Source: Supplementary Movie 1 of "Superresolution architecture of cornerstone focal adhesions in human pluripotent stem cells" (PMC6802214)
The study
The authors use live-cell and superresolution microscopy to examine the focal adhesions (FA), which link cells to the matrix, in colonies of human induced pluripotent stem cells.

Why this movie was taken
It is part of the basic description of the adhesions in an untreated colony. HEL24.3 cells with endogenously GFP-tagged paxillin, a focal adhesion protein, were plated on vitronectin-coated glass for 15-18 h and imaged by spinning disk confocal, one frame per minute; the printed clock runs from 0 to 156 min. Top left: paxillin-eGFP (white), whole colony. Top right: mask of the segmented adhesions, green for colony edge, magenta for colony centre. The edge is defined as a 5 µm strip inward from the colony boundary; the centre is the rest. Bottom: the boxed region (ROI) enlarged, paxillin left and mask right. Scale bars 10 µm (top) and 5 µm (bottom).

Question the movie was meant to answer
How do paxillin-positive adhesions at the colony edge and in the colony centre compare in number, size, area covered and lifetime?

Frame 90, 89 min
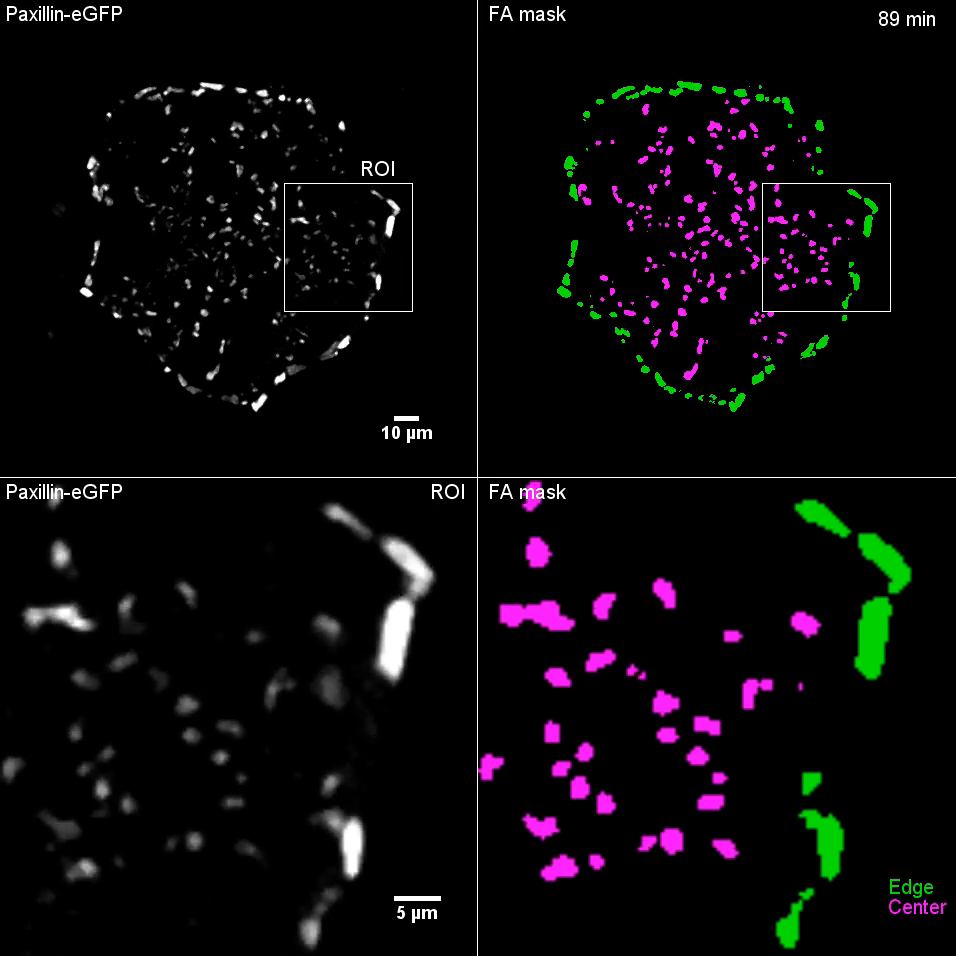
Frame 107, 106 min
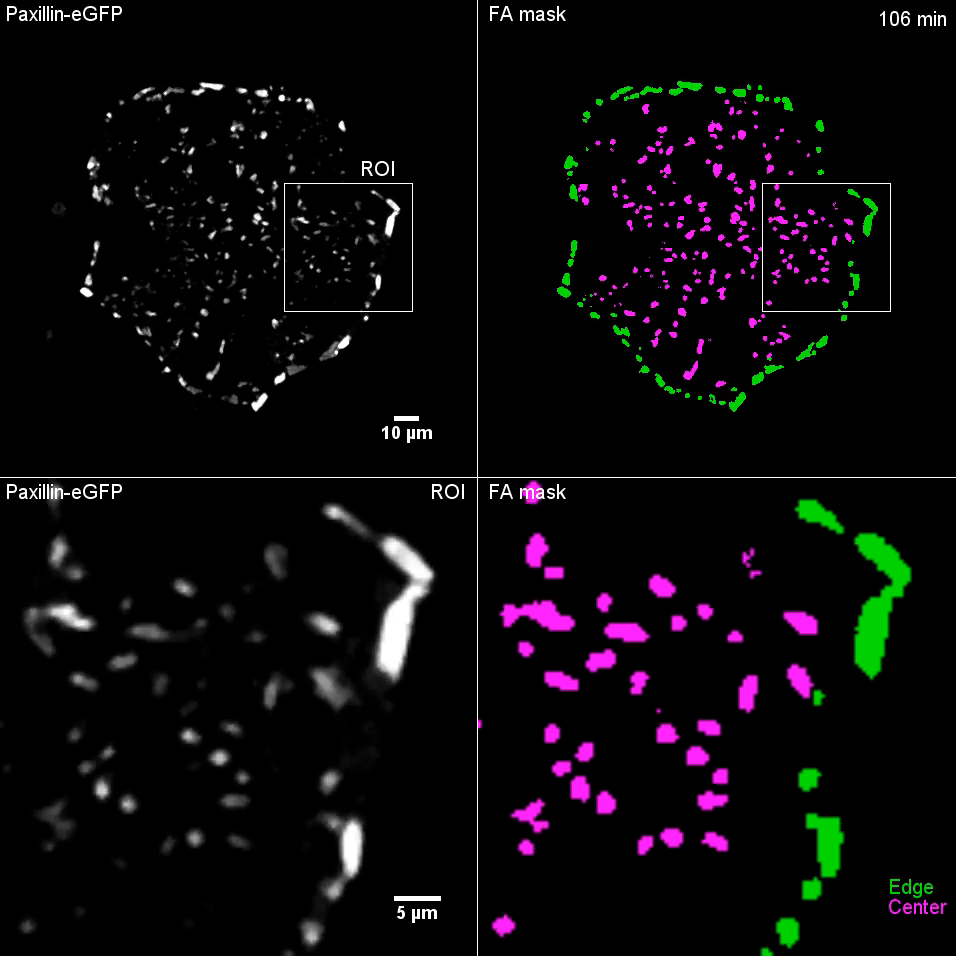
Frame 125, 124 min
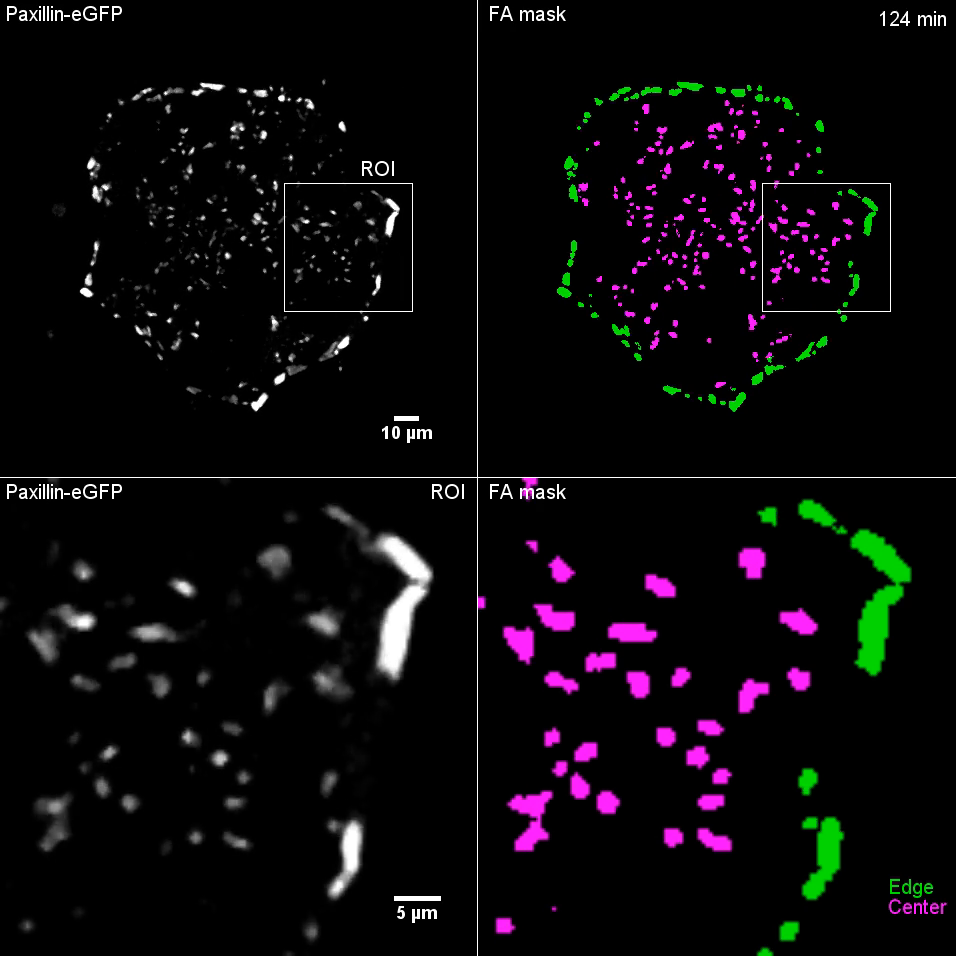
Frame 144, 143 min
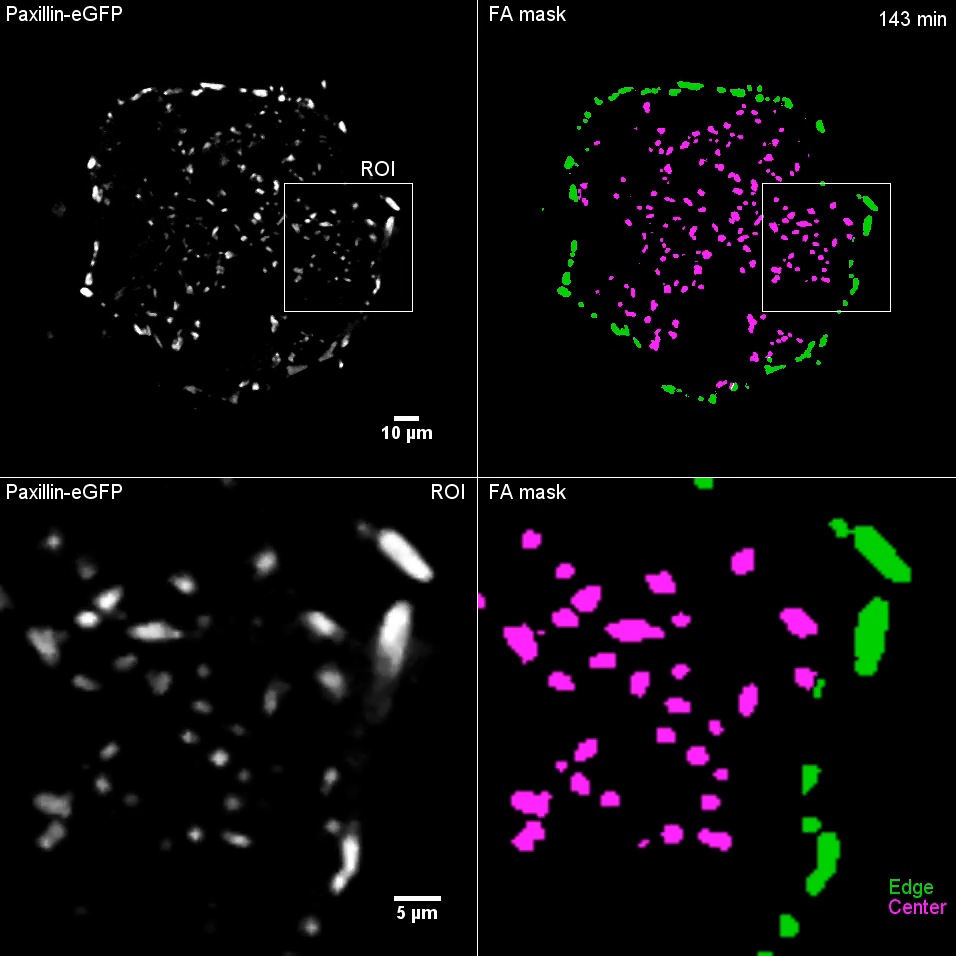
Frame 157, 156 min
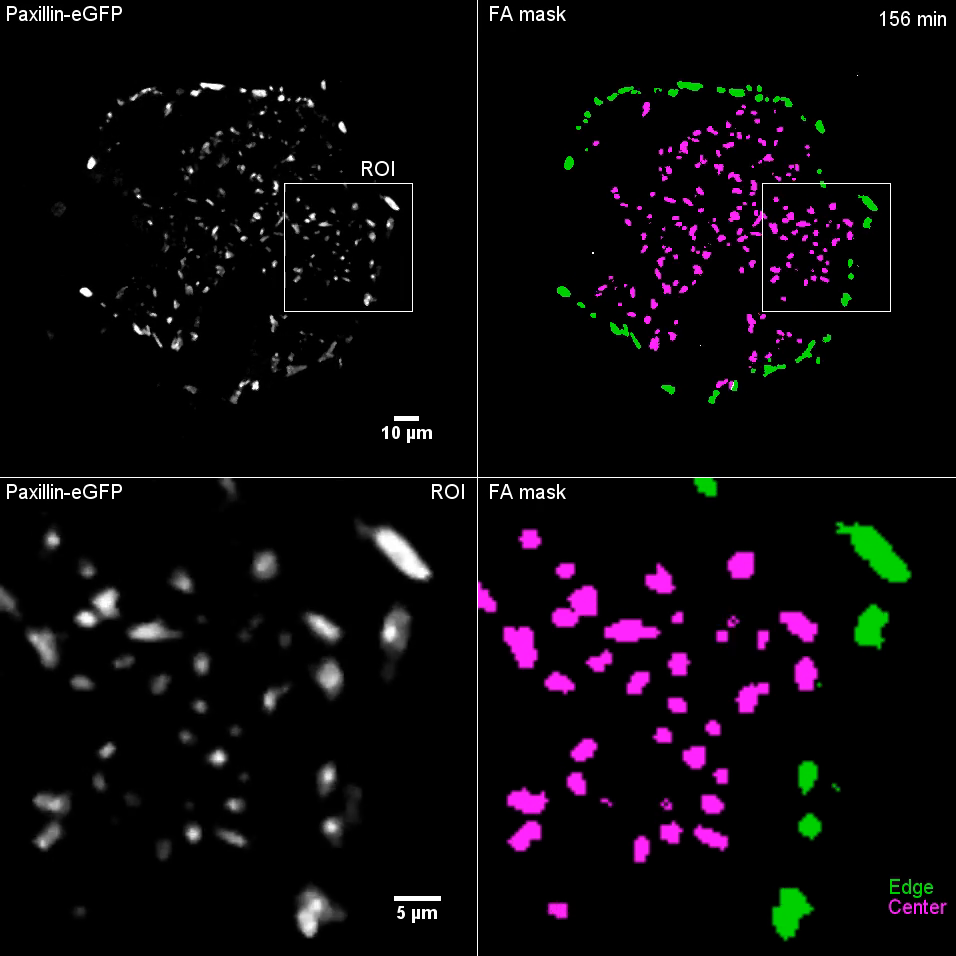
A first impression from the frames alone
Small satellite adhesions survive the plaque they flank and take over as the anchor line. Seen: a small spot above the plaque, present from about 40 min, and a side arm that separates into a spot by about 124-133 min both lie next to or slightly inward of the lowest plaque. When the plaque vanishes at 144 min these small spots remain, and the separated one is larger by 147 min. This reverses the size-lifetime relation during collapse. Inference: satellites may attach to a different bundle or cell, or form a reserve line that catches a recoiling edge.

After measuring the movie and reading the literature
Some small adhesions grow when big one fails
In one stem-cell colony, when large rim anchors were lost within a minute or two, a few small anchors within about 10 µm stayed and began to brighten at once (4 of 12 counted, in 2 of 3 episodes), while most other small neighbours did not grow and two vanished with or just before the big ones.

Colonies of human pluripotent stem cells are ringed by large, stable paxillin plaques. The reader proposed that, when the lowest plaque in the enlarged region fails, small adhesions beside it survive and take over as the anchor line. Why they survive, and whether they carry load, cannot be tested here: there is no actin, membrane or tension label.

The observation holds. The plaque fades from frame 143 and is gone at 145, while the plaque above loses most of its signal [3,4]. A separate spot above, a spot that rounded up from a side arm by about frame 112-118, and a third spot below remain [4,6]. They brighten 1.8-, 2.35- and 2.4-fold within 3-7 min, with fitted onsets at frames 143-145, while the median adhesion in the region does not change (1.05) [7,36]. Against this, all three had been nearly as bright, or in one case brighter, around frames 81-93 [40]. It is a sharp rebound more than a new level.

At the southern tip two plaques are lost at about frame 134. A fading inner satellite turns round, from 13 to 50 units by frame 141, twice its highest earlier level from frame 40 on; a second spot doubles more slowly [25,36,40].

I counted small adhesions 2-10 µm from failed plaques in three rim episodes. Five of 12 exceeded 1.5-fold; one was already rising, leaving 4 of 12, in 2 of 3 episodes. The same filter gives 19 of 390 far adhesions and 0 of 51 beside intact rim plaques in the same windows (p=0.003 and 0.0008; 0.018 and 0.004 without the hand-added satellite) [40]. The tests were designed after seeing the data, neighbours are not independent, and there is one colony.

Eight of 12 neighbours did not show triggered growth. One vanished with its southern plaque and one just before the western plaques, where no anchor line strengthened in the few frames left [25,36]. The eastern plaque's foot, once a separate adhesion, was lost with it [6]. So takeover is local and partial, not a rule.

The best reading is prompt local reinforcement of some neighbours, by load transfer or release from competition. Bead adhesions 5 µm apart are known to weaken each other and to be independent at 10 µm (PMC3556026) [39]; what is left as new is the converse, spontaneous case. Survival alone could mean that satellites belong to another cell while the plaque's cell retracts or rounds for division [33].

The source paper gives pooled lifetime, size and coverage; its overlay ends at 100 min, before every episode [9,10]. No supplement passage read mentions plaque collapse [14,15,35,41,42]. Decisive test: laser release of single plaques with actin and membrane labelled, in many colonies.

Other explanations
1. Satellites belong to a neighbouring cell while the plaque's cell retracts or rounds for mitosis. FOR: small adhesions below the ROI and at the west rim are lost before the plaques [5,13]; mitotic entry disassembles adhesions (PMC9106588) [33]. AGAINST: explains survival, but not growth starting within a minute unless load or space also passes over. No membrane marker; about 0.45 for survival, and compatible with growth.
2. Release from competition (paxillin or actin access). FOR: bead adhesions 5 µm apart weaken each other (PMC3556026) [39]; brightness gained is less than that lost [4]. AGAINST: nothing decisive. About 0.3.
3. Random turnover or rebound of fluctuating adhesions. FOR: A, B and the lower spot had been nearly as bright at about frames 81-93 [40]; 7-14% of far adhesions exceed 1.5-fold in the same windows [19]. AGAINST: onset timing, clustering, 0 of 51 beside intact rim plaques, two episodes [40]. About 0.2.
4. Fragments of the old plaque. FOR: B was bridged to it [6]. AGAINST: A was separate for about 100 min, B for about 25-30 min, and both brighten instead of decaying [4]. About 0.1.
5. Focus, gain or display. AGAINST: ROI median 1.05; a large interior adhesion falls to 0.86 [7]. About 0.03.
6. Growing satellites pull the plaque off. AGAINST: growth starts with or after the loss, within the 1-2 frame precision of the fit [36]. About 0.05.

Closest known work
Nearest: PMC3556026 (opened, passages) [39]. Optical-tweezer bead adhesions 5 µm apart reinforce to only about 60% of isolated ones and are independent at 10 µm or more; the authors suggest a shared stress fibre or protein pool. Same: adhesions within a few µm limit each other. Differs: artificial beads on the upper surface, force read-out, no removal of one adhesion. Left as new: the converse case, spontaneous loss of a natural plaque followed by growth of some neighbours, in a stem-cell colony.
- PMC4491829 (opened, passages) [37]: vinculin tension and adhesion area coupled in a size-dependent way; single adhesions, no neighbour loss.
- PMC3312244 (opened, review) [34]: force-driven maturation, citing Riveline 2001; general mechanism.
- PMC5795008 (opened, passages) [30]: variable responses of adhesion components to contractility; no neighbour loss in the passages found.
- PMC9106588 (opened, passages) [33]: adhesion disassembly at mitotic entry; supports rival 1.
- PMC6802214 (source, opened) [10]: the stable rim adhesions themselves.
- PMC2845277 and PMC5347591, tried from memory, were not available [32,38]. Ten searches found nothing closer.

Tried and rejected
- Image artefact: excluded by no duplicated frames, ROI median 1.05 and falling controls [1,7].
- 'Satellites usually outlive their plaque': not supported as a rule; two flanking spots vanished with or just before the plaques [25]. Nor is excess loss near failed plaques shown (p=0.21 and 0.64 [40]).
- 'Size-lifetime relation reversed': seen only for the few survivors; not tested as a relation.
- My earlier idea that inward, separate position decides survival: dropped as a claim; it rests on very few adhesions.
- 'Reserve line catches a recoiling edge': not seen in the west, though only 5 frames remain [13,36].
- First neighbour test mixed central adhesions with rim plaques and blurred loss times [11]; replaced by three rim episodes [19], then given simultaneous far and intact-rim controls and a prior-trend filter [40].
- Hand-placed boxes for south and west missed several spots [18]; redone at detected peaks [25].
- (372,237) at 1.49-fold and (322,341) at 1.94-fold were already rising before the loss and are not counted as triggered [25,40].
- ROI rank comparison p=0.003 [25] used hand-chosen satellites; exploratory only.
- Limits: 8-bit display-scaled, clipped black level, plaques saturated, one colony.

